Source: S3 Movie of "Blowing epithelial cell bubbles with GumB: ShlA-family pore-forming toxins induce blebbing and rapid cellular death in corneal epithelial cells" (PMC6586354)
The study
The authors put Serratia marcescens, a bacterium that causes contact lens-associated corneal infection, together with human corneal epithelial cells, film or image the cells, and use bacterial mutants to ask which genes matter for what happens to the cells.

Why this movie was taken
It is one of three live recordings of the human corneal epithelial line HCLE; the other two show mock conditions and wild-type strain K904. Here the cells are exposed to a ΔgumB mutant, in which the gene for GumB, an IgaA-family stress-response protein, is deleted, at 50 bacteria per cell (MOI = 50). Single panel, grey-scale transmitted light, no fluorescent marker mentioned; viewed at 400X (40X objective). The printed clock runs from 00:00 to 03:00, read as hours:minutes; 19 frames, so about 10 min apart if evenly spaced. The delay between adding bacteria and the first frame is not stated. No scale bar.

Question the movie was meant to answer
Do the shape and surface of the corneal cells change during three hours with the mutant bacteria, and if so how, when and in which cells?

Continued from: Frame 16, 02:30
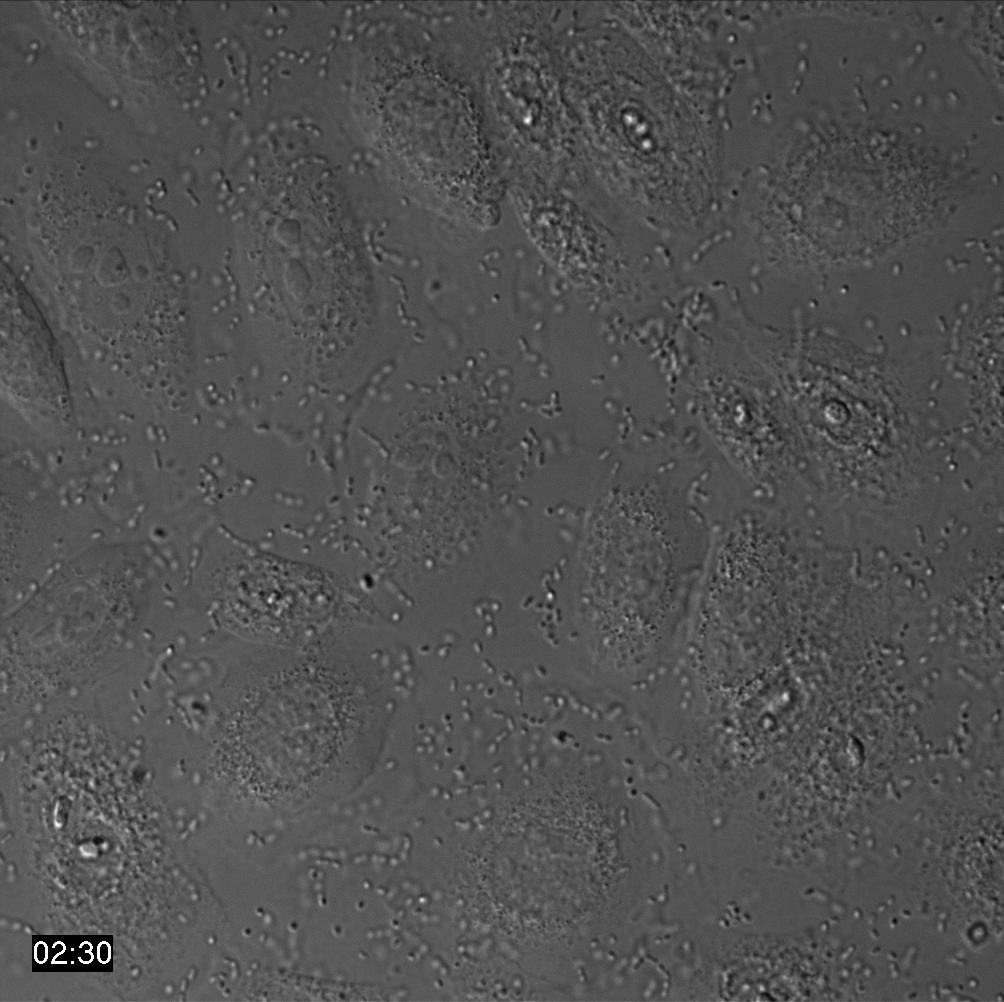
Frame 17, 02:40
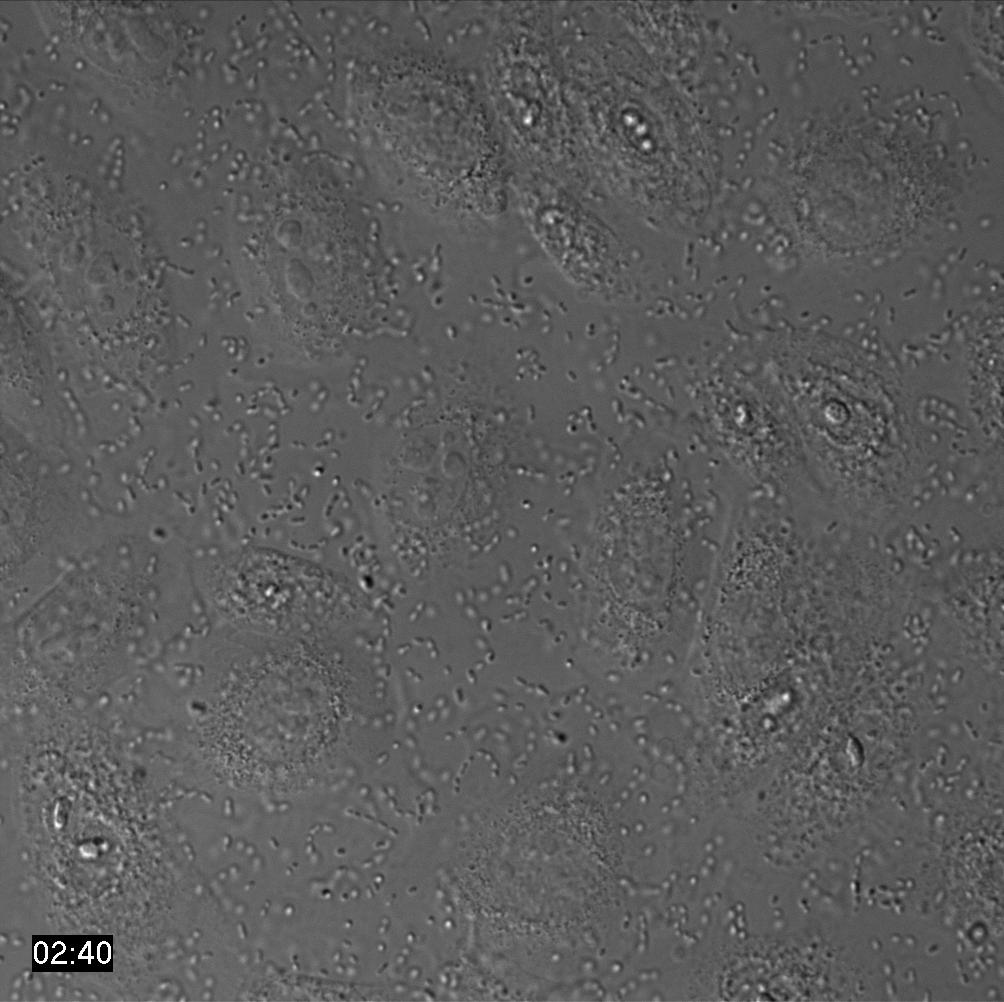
The HCLE cells can still reverse their retraction, which requires a working actin cortex and renewable adhesions. The left-edge cell, which had drawn up thick behind a sharp margin, loses that steep border within ten minutes and appears to flatten into thin cytoplasm, probably by relaxing tension and extending a lamella; much of it lies out of view, so this is less certain than the other movements. The granular body of a second cell shows at the edge just below it. The flat cell below both keeps a straight ridge along its upper side, already faintly present at 02:30 and now clearer, more like a fold or local retraction than a bleb. The upper spindle's granular flank also softens, while the right cell of the central pair keeps an elongated granular body.

Bacteria have become denser, most obviously in the open area among the left-hand cells. The clump beside the compact right-hand pair has largely gone and smaller groups lie elsewhere, so at least some clusters are loosely attached. Division, settling and drift probably all contribute.

A few clear round bodies at the upper-right cell's lower margin could be vesicles, small blebs or out-of-focus bacteria. I see no widespread blebbing or rounding; most fixed compact cells are unchanged.

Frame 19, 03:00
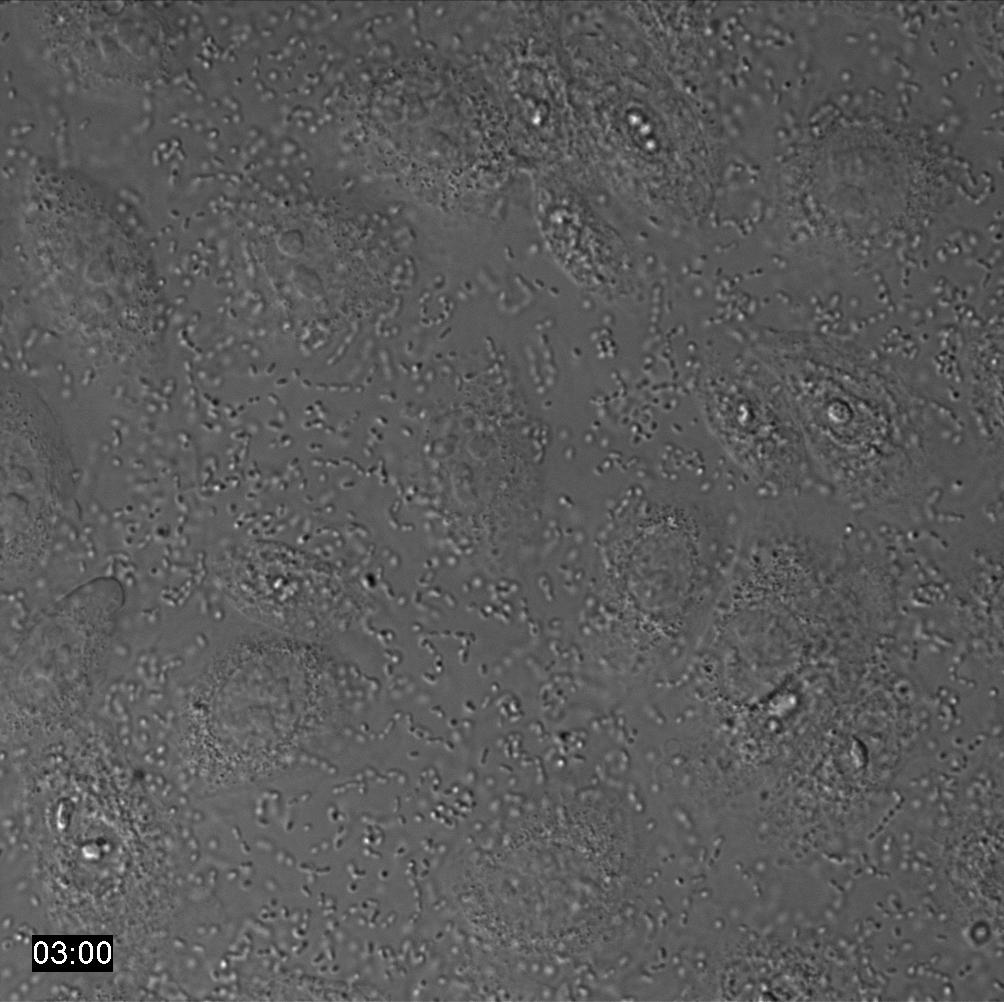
The motile HCLE cells are still remodelling after three hours, with no widespread blebbing or collapse despite the dense ΔgumB population. A cell moves in from the left edge, its nucleoli distinct behind a smooth margin; its granular body was already at the edge, so it may be a different cell from the one that flattened at 02:40. The cell above it draws into a sharper-edged oval, the flat cell beside that one broadens, and the left central cell shortens against its right neighbour. Such uncoordinated changes fit actomyosin-driven migration, and cells in the mock recording are still moving in the same way at this time.

The flat cell at the lower left is the exception to watch: its straight ridge becomes a broad arc by 02:50, then a blunt, organelle-poor lobe. I therefore revise the fixed fold suggested at 02:40 to an active margin, probably a curling lamella, although a single large bleb is possible.

Bacteria form more chains and clusters around and over cells, probably through division and adhesion. They have been denser for over an hour than wild-type bacteria were at 00:30, when most cells there carried blebs, so too few attached bacteria cannot by itself explain the smooth surfaces. Reduced ShlA could, but no toxin is measured. The compact cells stay still and mark a group that failed early, so the tolerance described here belongs only to the flat cells.

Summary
HCLE cells stay flat because the actin cortex resists internal pressure while adhesions hold the edges out; migration depends on actomyosin contraction and new lamellae. At 00:00 the field holds two populations in roughly similar numbers, flat cells and compact cells with bright nucleoli. They then diverge. The compact cells fail inside: between 00:10 and 01:00 granules coarsen, nuclei contract (the nucleolar span in the largest falls by about a quarter) and, from about 00:40, granules stop rearranging. They are probably dying or dead, without visible blebs.

The flat cells stay active. By 01:00–01:30 many have narrowed or thickened into spindles and ovals; from about 02:00 several re-spread with organelle-poor rims, probably lamellae. Large clear vesicles, probably macropinosomes, swell beside some nuclei until about 00:40 and then shrink. Rods, probably ΔgumB bacteria, are recognisable by about 01:10, roughly triple between 01:30 and 02:00, and are dense by 03:00, probably through division plus settling. In *Serratia*, deleting gumB strongly activates Rcs, which controls the cytolysin ShlA (PMC8470065); lower ShlA could explain the flat cells' tolerance, but was not measured here.

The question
Shape changes; the surface mostly does not. Flat cells draw in by 01:00–01:30, then several re-spread and keep moving to 03:00. Cells in the mock movie do the same, so this is probably ordinary migration. I see no widespread blebbing or rounding, even when bacteria are dense. In the wild-type movie, clear, organelle-free blebs appear around 00:20–00:30, merge into large bubbles and leave rounded, still cells by 03:00. The exceptions here are the blunt lobe on the lower-left cell at 03:00, probably a curling lamella but possibly a single bleb, and a thin-walled vesicle on one compact cell's tail, present from the start.

The answer is clear for large blebs and gross shape, and weaker for small blebs, which resemble unfocused bacteria. Each condition is one field, and the early failure of compact cells has no match in the mock field, so harmlessness of the mutant is not shown.

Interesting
1. Wild-type bacteria are already frequent on the cells at 00:10–00:30, while ΔgumB rods reach that density only near 01:50. Slow arrival, perhaps from lost motility since Rcs controls flagella in *Serratia* (PMC8470065), may delay harm, yet over an hour at higher density still gives no widespread blebs. I am fairly sure of the order, unsure of the weight of each cause. Centrifuge equal numbers of wild-type, ΔgumB, complemented and ΔgumB Rcs-deficient bacteria onto cells and time the blebs.

2. Rods form chains and small clusters. Poor motility, incomplete separation or adhesion could keep siblings together. I am confident of the pattern, not the mechanism. Film the same strains with and without HCLE cells, using membrane dye to show septa.

3. Compact cells contract their nuclei and freeze within the first hour, when few rods are visible. Prior damage, handling, or an early bacterial product could cause it; I am confident of the arrest, unsure of the cause. Film with viability and mitochondrial-potential dyes from before bacterial addition, alongside mock exposure and culture supernatant.

